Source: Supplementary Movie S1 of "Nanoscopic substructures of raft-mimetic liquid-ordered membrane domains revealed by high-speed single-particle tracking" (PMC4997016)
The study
The authors track single lipid molecules in artificial bilayer membranes on mica, using high-speed interferometric scattering (iSCAT) microscopy, to study how lipids move in membranes with and without raft-like liquid-ordered domains. No living cells are filmed.

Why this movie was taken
It belongs to the benchmark measurements in a membrane made of DiPhyPC, in the liquid-disordered phase, without raft-like domains. A trace of probe lipid (biotin-cap-DPPE) is labelled through streptavidin with 20 nm gold nanoparticles. The image is label scattering, not fluorescence: a particle appears as a dark spot, about 300 nm wide because of diffraction, far larger than the particle itself. The stationary background is removed computationally. Red marks are presumably the fitted particle positions and track; the movie caption does not explain them. Single panel. Recorded at 50 kHz; the printed clock runs from 0.0 to 998.4 ms, and the movie appears to show only about one image per 2.4 ms. Scale bar 300 nm.

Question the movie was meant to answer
How do individual labelled lipids move in this membrane, and can they be followed over time?

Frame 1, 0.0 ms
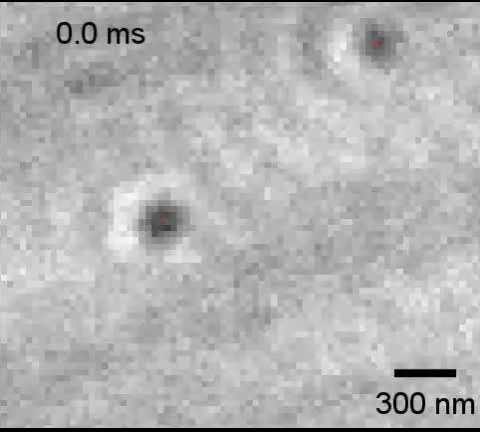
The system is a fluid sheet two lipids thick, lying on mica with probably a nanometre-scale water film beneath it. Its bulk lipid, DiPhyPC, has methyl-branched chains that pack poorly, so neighbours exchange places readily and the bilayer stays liquid-disordered. Thermal collisions should therefore push each lipid on a random walk within its leaflet, with no motor or preferred direction. The rare biotin-cap-DPPE probes join this walk, each carrying streptavidin and a 20 nm gold particle in the water above. The gold reports where the lipid anchor is, but streptavidin has several biotin sites, so a particle could hold more than one lipid and be slowed.

At the start, two labelled probes lie about 1.4 µm apart, far enough to be told apart and localised separately, each with a red mark at its centre. The unlabelled DiPhyPC between them gives no signal of its own, so the mottled background should not be read as lipid domains. One frame cannot show whether either probe is mobile. In another fluid bilayer (DOPC), 20 nm streptavidin-gold cut lipid diffusion from about 5 to 0.2–0.3 µm²/s without trapping it (PMC5964363), so I would expect displacements of roughly 50 nm between displayed images. The test is whether both probes wander freely, without the pauses or confinement that domains, substrate pinning or crosslinking might cause.

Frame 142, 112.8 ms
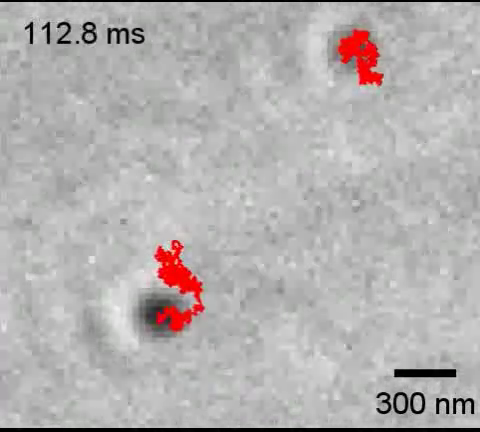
The membrane carries both labelled lipids as mobile passengers. Over 113 ms one probe ends about 450 nm from its start, while its neighbour reverses direction and ends only about 140 nm away. The two paths do not share a direction, which argues against a common flow or stage drift and fits independent thermal kicks.

The first probe spends roughly 20 to 90 ms retracing an area about 200 nm across, then moves some 200 nm off it by 113 ms along a thin path. This needs no hold on the mica or crosslinked second lipid: a free two-dimensional walk revisits places by chance, and walks at this probe's rate often contain a spell this compact. The oldest part of the trail is erased, so the trail understates the area explored.

Steps between displayed images give about 0.34 µm²/s for the first probe and 0.13 for its neighbour, close to published values for lipids under 20 nm gold. Both are far slower than an unlabelled lipid should be, so drag from the gold, probably with several lipids under one particle, already shapes the motion.

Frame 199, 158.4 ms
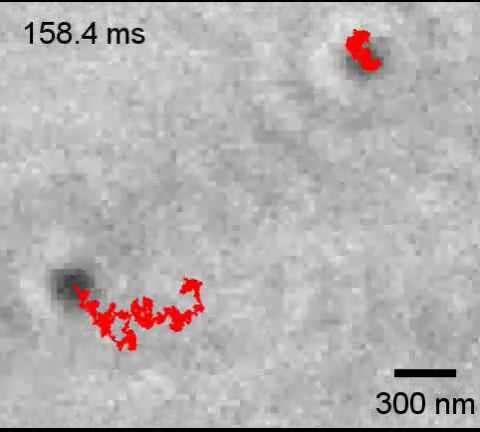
The two lipids now behave unequally, though both remain mobile. The first probe travels about 440 nm in 46 ms, leaving its earlier patch entirely, while its neighbour shifts only about 75 nm and keeps crossing ground it has already covered. The first probe's path is not a straight run: it steps back, swings one way at about 137 ms and the other by 144 ms, then moves outward, so its net progress is probably just a lucky sum of thermal kicks.

Steps between displayed images give about 0.6 µm²/s for the first probe and 0.2 µm²/s for its neighbour, and over the whole record so far about 0.43 and 0.15. Chance errors near 10% on those longer averages are too small to explain the gap. Because both lie in the same domain-free bilayer, the gap may reflect labelling: one gold particle may hold a single lipid and the other two or more. A bigger particle or a gold cluster on the slow lipid is unlikely, since its spot scatters about a quarter less light, not more. Local drag from mica could also slow it.

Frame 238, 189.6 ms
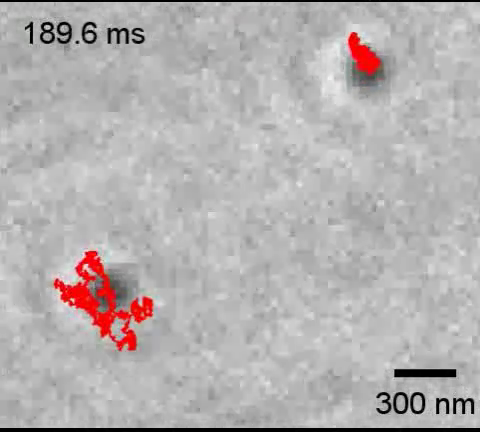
The first lipid's outward run ends and it doubles back, as expected if the run was chance. It drifts back slightly until about 168 ms, shifts roughly 175 nm within 7 ms, then swings back beside ground it has already crossed. It finishes about 170 nm from where it began this interval. With no visible change in its bilayer setting, both the lingering and the jump fit the same thermal walk. Its steps again give about 0.5–0.6 µm²/s.

The neighbour makes one excursion of about 110 nm out and back, around 168 to 175 ms, and ends only about 60 nm away, so it is slow but not stuck. Its steps give roughly 0.14 µm²/s. Its trail is compact, about 230 nm long, but a free walk at that rate typically spans only about 200–300 nm in the time the trail covers. Slow diffusion therefore explains the small area by itself, and nothing here calls for holding by mica or a crosslinked label beyond the drag that sets the rate.

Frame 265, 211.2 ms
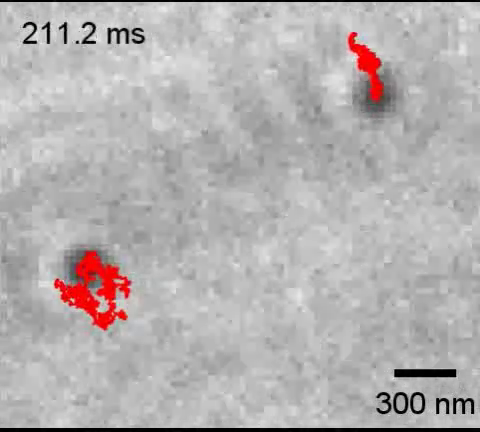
The neighbouring lipid leaves the compact patch where it had lingered and crosses fresh membrane, so whatever slows it does not keep it in one place. It moves about 130 nm in 22 ms, mostly in the first half, then dithers at its new position, and its trail lengthens from about 230 to 370 nm. The small steps and the modest net gain both fit slow free diffusion at about 0.1–0.2 µm²/s, probably reflecting extra drag on a multiply bound label.

The first lipid stays on or beside familiar ground. It zigzags by steps of up to about 100 nm with little net gain until about 204 ms, then moves roughly 140 nm back by 211 ms to a part of its path visited before. Its steps still average about 0.5 µm²/s, so this return fits a random walk and needs no trap. Its trail looks more compact partly because its oldest arm is being erased, which is not evidence of confinement.

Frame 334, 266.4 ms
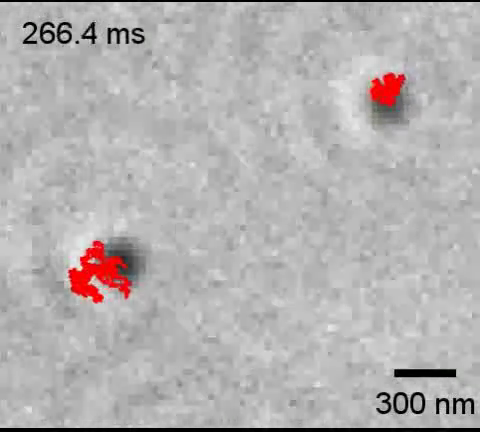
Both lipids keep diffusing without gaining much ground, as a random walk often does. The first circles through its familiar patch: it drifts to one side, swings about 130 nm across between 226 and 230 ms, then 130 nm another way by 238 ms, and finishes about 160 nm from its start. All its positions fall within about 230 nm. Its steps still give about 0.4 µm²/s, so it is the faster lipid but turns back by chance. Its trail loops around a small unvisited gap, but this is probably a chance omission and not an obstacle or domain.

The neighbour strays and returns until about 247 ms, moves roughly 130 nm within 10 ms, and ends only about 65 nm from its start, again near 0.2 µm²/s. Its older arm has been erased, because each point of the trail lasts only about 72 ms. Slow diffusion alone would often give a trail as small as the present 200 nm, so it needs no trap. The persistent speed difference favours a lasting cause such as a multiply bound label, though local mica drag remains possible.

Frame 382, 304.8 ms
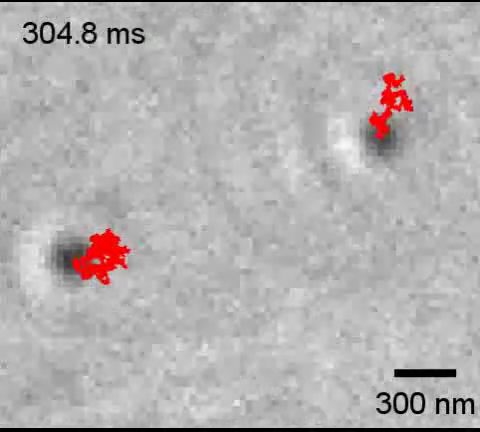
The neighbour leaves its compact patch, again showing that it is slow but not held. It sidesteps about 110 nm by 278 ms, swings back, then crosses onto fresh membrane by 293 ms and advances again by 305 ms. It ends roughly 170 nm from where it began, with a trail about 340 nm long. Its steps give about 0.2 µm²/s, against 0.3 for the first lipid, so in these 38 ms alone the two cannot be told apart. That closeness is within chance: averaged over the record so far they run at about 0.42 and 0.16 µm²/s, with errors near 10%, so a lasting difference, perhaps a multiply bound neighbour, remains well supported.

The first lipid shifts about 120 nm by 274 ms, lingers while refilling familiar ground, then drifts to the opposite side of its patch, about 220 nm from its start. The two net displacements lie nearly at right angles, again favouring independent thermal walks over shared flow, and neither needs a trap.

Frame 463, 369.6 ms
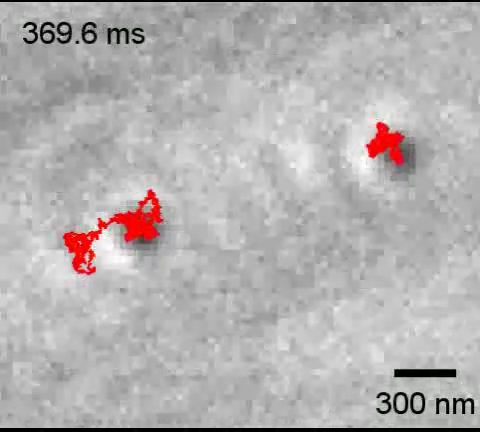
The first lipid leaves its familiar patch, while its neighbour stays in a small one. The first reaches the patch edge by about 326 ms and crosses some 170 nm of fresh membrane by 338 ms. It then wanders in a new area, swings about 170 nm out by 358 ms and is back by 370 ms, ending about 370 nm from its start. Its trail shows two dense clusters joined by a thin thread. In cell membranes this pattern can suggest hopping between compartments, but this bilayer has no cytoskeleton and a free walk also makes clusters, so I infer no barrier.

The neighbour dithers throughout and ends only about 110 nm away, its trail shrinking to about 250 nm as the older arm is erased. The rates are about 0.4 and 0.12 µm²/s, a gap larger than sampling error, and each lies within error of that lipid's earlier average. A doubly bound label or mica drag is again likely for the neighbour, acting steadily as far as these steps can tell.

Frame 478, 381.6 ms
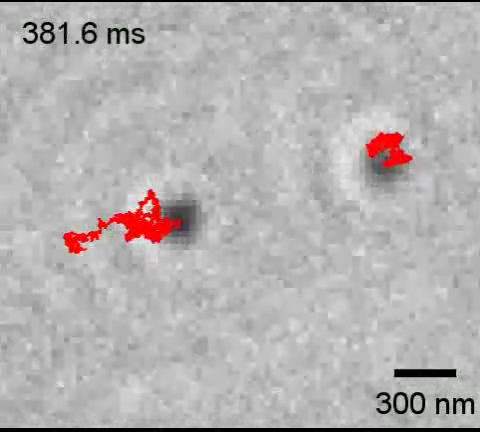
The first lipid strays about 180 nm further into fresh membrane in 12 ms, while its neighbour backs up by about 80 nm. The first does not travel steadily: it steps outward until about 374 ms, stalls with a slight fall back by 377 ms, then moves out again, as thermal kicks would produce. Its 2.4 ms steps give about 0.3 µm²/s, against roughly 0.2 µm²/s for the neighbour, but five steps cannot separate them. Both fit their averages over the record so far, about 0.4 and 0.15 µm²/s. This interval leaves the case for extra drag on the neighbour, probably from a multiply bound label or mica contact, where it stood.

The two lipids move toward each other, so their separation shrinks from about 1.3 to just under 1.1 µm. Opposed motion again argues against shared flow, and at this distance, far beyond the particle size, I would not infer attraction. They remain separate enough for each to be followed without confusion. The older ends of both trails are being erased, so the thinning cluster on the first trail is not a change in the membrane.

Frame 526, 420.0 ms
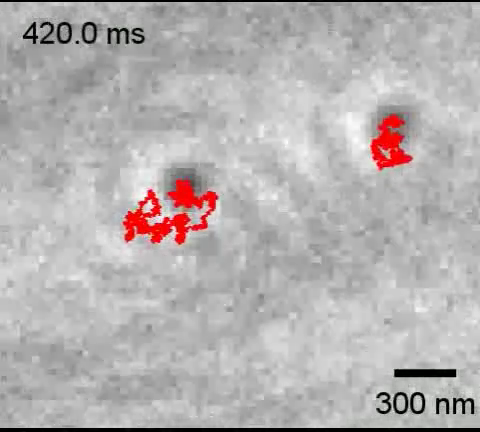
The first lipid makes a quick detour and curls back, while its neighbour drifts slowly onto fresh membrane. The first lingers until about 394 ms, shifts roughly 160 nm by 398 ms, then curls back to finish about 160 nm from its start. Its steps give about 0.4 µm²/s, against 0.1 for the neighbour, so the gap between them is as wide as before. This again favours lasting extra drag on the neighbour, probably from a multiply bound label or mica contact.

The neighbour recrosses its old patch and, after about 408 ms, drifts onto fresh membrane, ending about 180 nm away, so it is not trapped. Both net displacements happen to point the same way, which flow or drift could produce, but the individual steps differ in timing and often oppose each other, favouring independent thermal walks. Their separation dips to about 0.9 µm during the first lipid's detour and is back to nearly 1.1 µm at the end: the approach does not persist, as expected without attraction. The gap inside the first trail's loop is probably just unvisited membrane.

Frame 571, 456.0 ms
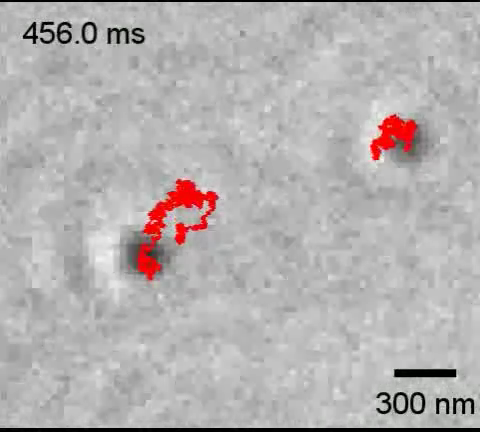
The first lipid breaks away from the place where it lingered and travels about 380 nm in 36 ms, while its neighbour dithers and ends only about 95 nm away. The first shifts aside, jumps back roughly 120 nm between 427 and 432 ms, then reaches fresh membrane with a 140 nm step between 444 and 449 ms, leaving a thin link in its trail. On the way it crosses part of the open area its trail had curved around, so at least that part is ordinary accessible bilayer.

The rates are about 0.4 and 0.1 µm²/s, close to each lipid's average from the start. Because the neighbour stays slower across several patches, a multiply bound label now seems likelier than one sticky mica site.

The lipids separate from about 1.1 to 1.4 µm in diverging directions, again fitting independent thermal walks.

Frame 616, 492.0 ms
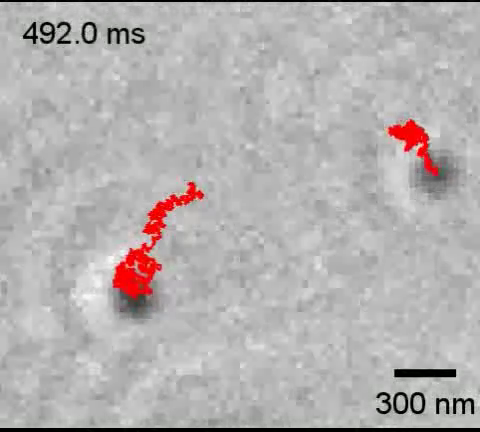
The two lipids make equal net progress by different means: the first hops and then refills a small patch, while its neighbour moves steadily onto fresh membrane. The first steps about 155 nm outward by 463 ms and 120 nm sideways by 468 ms. It then mostly retraces a small region, ending about 200 nm from its start. A fluid bilayer needs no trap for this, since a two-dimensional walk often revisits ground, and the lipid is at the patch edge by 492 ms.

The neighbour ends only about 50 nm from its start at 473 ms, then advances some 250 nm to finish roughly 220 nm away. Despite equal net progress, the step rates remain unequal, about 0.34 and 0.21 µm²/s, so the first has not become the slower. Slow but free motion still fits a multiply bound label, though local mica drag is not excluded.

Both lipids end in partly similar directions, but their early steps differ, favouring independent thermal kicks over flow. Their separation reaches about 1.6 µm.

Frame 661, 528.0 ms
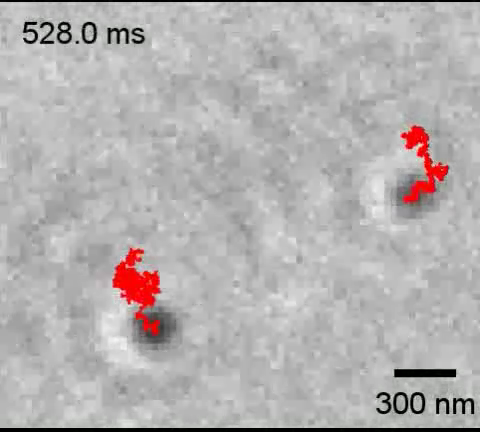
The first lipid roams its patch and then escapes, so nothing encloses it permanently. Until 516 ms it crosses the patch repeatedly, filling small gaps, so those were simply unvisited bilayer. It then moves about 150 nm within 5 ms and a further 140 nm onto fresh membrane by 528 ms, ending about 190 nm from its start.

It had stayed for roughly 50 ms within an area about 180 nm across. That is compact for its rate if this spell is judged alone, but a free walk as long as this record usually contains one such spell somewhere, so it is not evidence of holding. A point-like mica bond would not let it roam the whole patch, and no domain is expected here.

The neighbour turns back across fresh membrane by small steps and ends about 150 nm away. The rates are about 0.3 and 0.13 µm²/s, again favouring extra drag on the neighbour, probably from a multiply bound label. The separation falls to 1.4 µm because the lipids move in different directions, which fits independent walks.

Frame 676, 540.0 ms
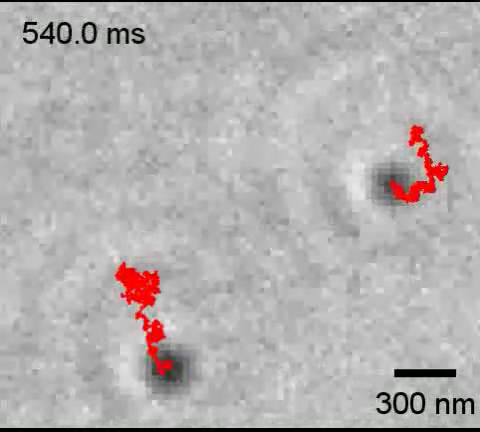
The first lipid completes its escape: it moves about 215 nm in 12 ms and ends roughly 450 nm from the centre of its old patch. It mostly shuffles over about 100 nm of membrane until 535 ms, then moves some 170 nm outward by 540 ms. Its trail therefore shows a large cluster, a thin link and a smaller cluster, which a memoryless thermal walk can draw without barriers. The lipid shows no drag left over from its compact spell: its five steps give about 0.6 µm²/s, with an error near 0.3.

The neighbour curves onto fresh membrane by short steps, ending about 110 nm away. Its rate, near 0.13 µm²/s, fits a slow but free lipid, probably carrying a multiply bound label.

The two move in clearly different directions, arguing against shared flow. Their separation dips to nearly 1.35 µm and ends again near 1.4 µm: the first moves almost across the line joining them, while the neighbour comes a little closer and the first lipid's last outward step undoes it. This constancy implies no coupling.

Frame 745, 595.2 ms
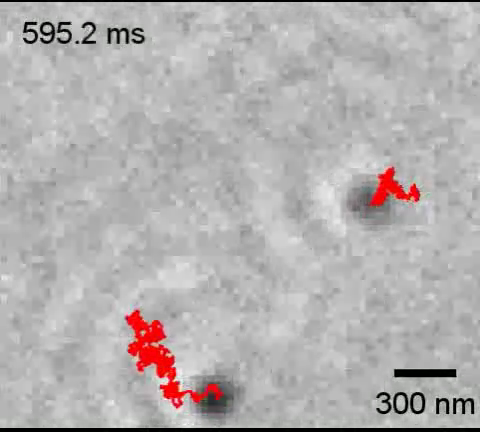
The first lipid reverses and then makes a long excursion, which shows that the thin link in its trail was not a channel between compartments. By 559 ms it has backed up about 300 nm, most of the way to its old patch. It then travels some 575 nm outward by 595 ms. On the way it fills in membrane beside the link, so that strip was just bilayer not yet sampled. The outward steps run broadly the same way, but I chose the turning point as their start, and at least one in five free walks at this rate and length includes so long a run. The last 240 nm, crossed within 10 ms, leaves another thin link that needs no barrier either.

The neighbour dithers until about 576 ms, then edges onto fresh membrane, ending some 140 nm away. The rates are about 0.5 and 0.1 µm²/s, a wide gap that again favours lasting extra drag on the neighbour, probably from a multiply bound label. Separation falls to about 1.2 µm, without suggesting attraction.

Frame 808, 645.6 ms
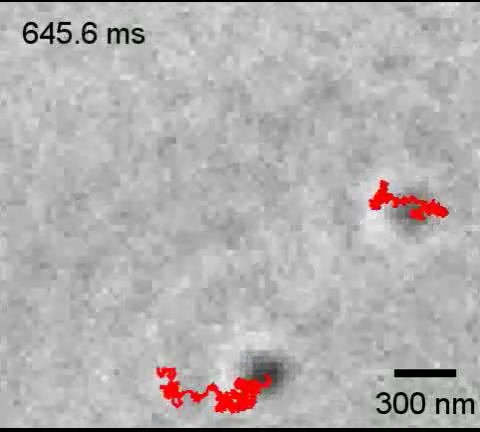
The neighbour makes an unusually long run for a slow lipid, while the first lipid gains ground late. The neighbour moves about 310–320 nm between 600 and 622 ms along a thin path, with about 150 nm of it within 5 ms, dithers, then backs up some 120 nm by 646 ms. Free walks at its rate seldom hold so long a run in so short a time, only about one in a hundred, so brief release from a mica contact or loss of one anchor deserves some weight. A rare lucky sum of kicks is not excluded, and its stepping rate over the interval, about 0.17 µm²/s, is ordinary for it. The whole sample did not shift, because the first lipid moves slightly the other way during the fastest part.

The first lipid shuffles with only about 130 nm of net gain until 636 ms, then shifts about 130 nm onto fresh membrane. Its steps give about 0.3 µm²/s, so it remains the faster stepper and the case for lasting extra drag on the neighbour stands.

Their separation, now about 1.1 µm, implies no attraction.

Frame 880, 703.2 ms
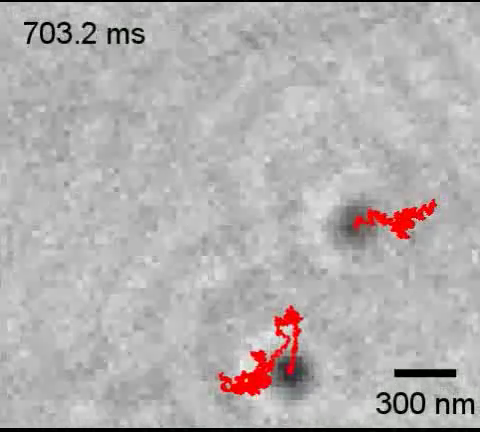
The first lipid makes another long excursion and return while its neighbour undoes its recent run, as two independent thermal walks can. The first backs into its old patch until about 665 ms, then strays roughly 460 nm out over 29 ms. It then falls back some 280 nm within 10 ms, ending only about 125 nm from its start. This return nearly parallels the outward path without filling the strip between, so the gap is probably just unsampled bilayer.

The neighbour dithers until 665 ms, then drifts back past where its earlier run began, ending about 290 nm away. That return shows the run was no one-way escape, although it cannot say whether a mica contact had briefly let go. The rates are about 0.46 and 0.16 µm²/s, the same gap as in most of the record, and extra drag from a multiply bound label explains it best.

The lipids approach to about 0.65 µm, then separate to 0.8 µm, showing no sign of attraction.

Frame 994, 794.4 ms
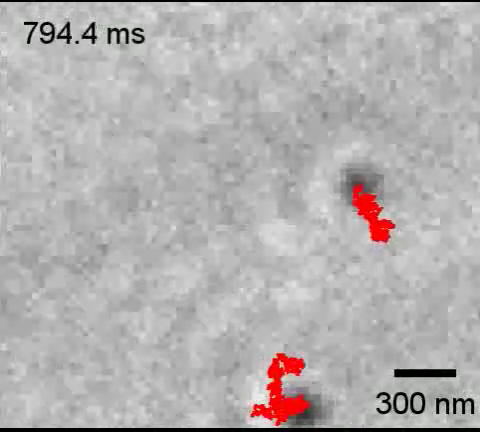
The two lipids make the same net progress, about 200 nm each, but in nearly opposite directions, as independent thermal walks can. The first lipid shuffles over a small area until about 734 ms and fills the lower part of the strip between its earlier outward and return paths, so that part was ordinary bilayer not yet sampled. It then moves roughly 175 nm within 15 ms onto fresh membrane and roams a new patch. That patch lies at the edge of the imaged field, where its spot is clipped and its position less certain.

The neighbour backs up, dithers, then turns onto fresh membrane after 749 ms, with about 110 nm gained by 763 ms and as much again by 794 ms. The rates are about 0.28 and 0.20 µm²/s, too close to separate over this interval alone. Extra drag from a multiply bound label remains plausible, but this interval adds little support.

Separation grows from about 0.8 to 1.15 µm, weakening any case for shared flow or attraction.

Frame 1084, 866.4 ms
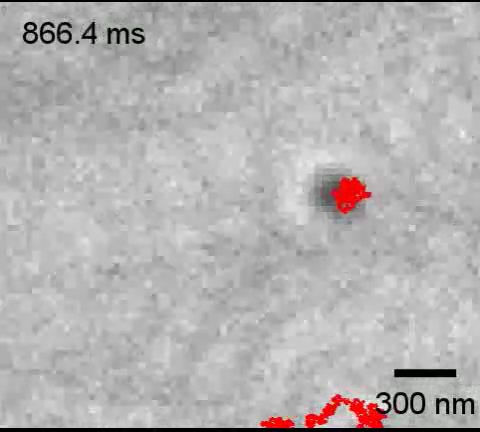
The first lipid wanders out of the imaged field, so following it ends because it is mobile and not because the label fails: gold scattering does not bleach. Its spot is nearly lost at the field edge at 806 ms and reappears further along by 814 ms. The break in its trail there probably marks a short spell outside the field, not a jump. It then arcs about 340 nm across fresh membrane by 842 ms, but its spot is all but gone by 850 ms and absent at 866 ms, while its old trail is erased without growing. Label detachment is possible, but diffusion across the nearby edge is simpler.

The neighbour circles a compact patch, strays about 140 nm between 842 and 854 ms, then turns partly back, ending roughly 130 nm away. Its trail shrinks to about 190 nm. A rate of about 0.17 µm²/s explains this without a trap; multiply bound label or mica drag remain equally possible.

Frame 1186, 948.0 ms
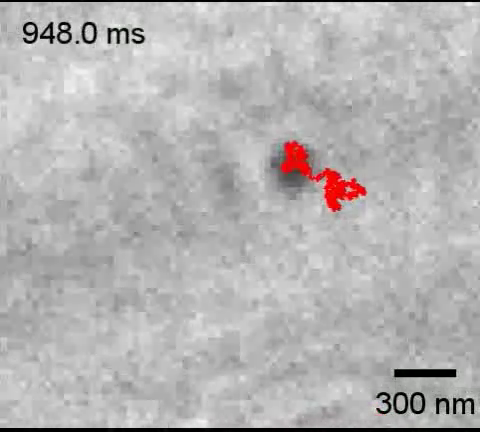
The one lipid still in view stays mobile, so its lingering ends without any visible change in the bilayer. The neighbour dithers around its compact patch until about 907 ms, then crosses roughly 290 nm of fresh membrane by 934 ms and backs up some 80 nm. It ends about 260 nm from its start, leaving two dense clusters joined by a thin link, which again needs no barrier. Its steps average about 0.2 µm²/s, within its usual range. Release from mica could explain the run, but a slow thermal walk, perhaps with a multiply bound label, does so too.

The first lipid does not return, and its trail is gone by 922 ms. Its last surviving piece lies at the field edge, which supports departure by diffusion, though detachment remains possible. With one probe left, shared flow can no longer be tested, but the neighbour's steady gold scattering still allows it to be followed after nearly a second.

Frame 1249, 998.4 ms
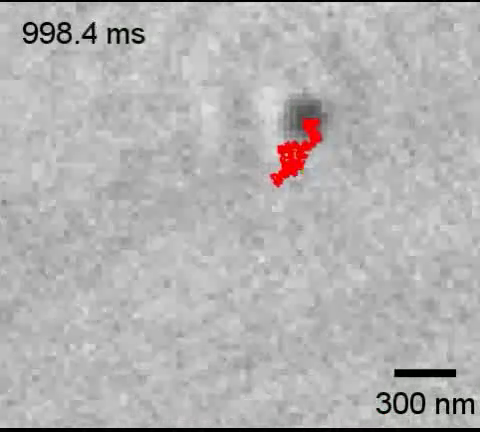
The remaining lipid keeps diffusing to the end of the record, with no trap or barrier needed. The neighbour strays about 90 nm onto fresh membrane by 958 ms, turns back through its patch by 972 ms, and emerges on the opposite side. It then crosses new bilayer to 991 ms and dithers, ending about 255 nm from its start. Reversing through its own patch and leaving the other way is what motorless thermal kicks produce. Its steps give about 0.25 µm²/s, above its average but within the scatter of so few steps. The background mottling fades without any clear change in its motion, again arguing that this was not domain structure.

The first lipid does not return. Over the record the first ran at about 0.39 µm²/s and the neighbour at 0.16, and for both the mean squared displacement grew nearly in proportion to time from 2 to 72 ms, as free diffusion should. The 2.5-fold difference is far larger than the sampling error of about 5% on each rate. It is best explained, though not proven, by a multiply bound label on the neighbour; mica drag remains possible. Both could be followed while in the field, because gold does not bleach.

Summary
The bilayer is a fluid sheet in which thermal collisions carry each lipid on a random walk, with no motor. Branched DiPhyPC chains keep it disordered, and each gold label reports where its anchoring lipid or lipids are. From 0 ms two labelled lipids, about 1.4 µm apart, moved independently. The first diffused at about 0.39 µm²/s. It circled a patch until about 320 ms, left by 338 ms, roamed a compact area around 468–516 ms, escaped, and made an excursion of about 575 nm by 595 ms. It reached the field edge near 800 ms and was all but gone by 850 ms. Its neighbour, at about 0.16 µm²/s, dithered in small patches but kept leaving them, notably at 600–622, 907–934 and 972–991 ms. The first was the faster in every successive 48 ms stretch while both could be followed. Neither lipid stayed trapped. Their steps were essentially uncorrelated, which argues against shared flow, and their changing separation gave no sign of attraction. Extra drag on the neighbour, probably from a multiply bound label, best explains its slowness.

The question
The movie clearly shows that single labelled lipids can be followed: the neighbour to 998.4 ms, the first until it crossed the field edge (about 800–850 ms). Both wander, revisit ground and reverse, as at 266.4, 456.0 and 645.6 ms. For each, mean squared displacement grows nearly in proportion to time from 2 to 72 ms, successive steps are nearly uncorrelated, and 48 ms averages of the rate vary no more than chance predicts. That is free two-dimensional diffusion at these scales, with no lasting confinement. Two lipids and images 2.4 ms apart cannot exclude brief holds at finer scales; the full 50 kHz tracks from many lipids would be needed. The rates describe labelled lipids: in a DOPC bilayer, 20 nm streptavidin-gold slowed lipids 20–25-fold without making their motion less free (PMC5964363).

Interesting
First, two lipids in the same bilayer differed about 2.5-fold in mobility, far beyond sampling error. The label on the slower one may bind two or more lipids, or meet more mica drag. It is not a bigger particle or gold cluster, since it scatters about a quarter less light. Others also blame crosslinking for most of the slowing by gold, although blocking spare sites with free biotin did not help them (PMC5964363). I am confident of the difference, less of its cause. Monovalent streptavidin or less biotin-lipid should narrow the spread if multivalency is responsible.

Second, the neighbour's run of just over 300 nm at 600–622 ms is longer than about 99% of free walks at its rate would contain. Release from a transient mica contact or brief loss of an anchor could do this; so could rare chance, and I have low confidence in any real switching. Comparing many full-rate tracks with simulated walks, and using a polymer-cushioned or free-standing bilayer, would test it.

Third, the first lipid roamed an area about 180 nm across for some 50 ms before escaping. This looks like confinement but is not: most free walks of this length and rate contain a spell as compact. Only repeated confinement of different lipids at the same place would indicate a real structure.

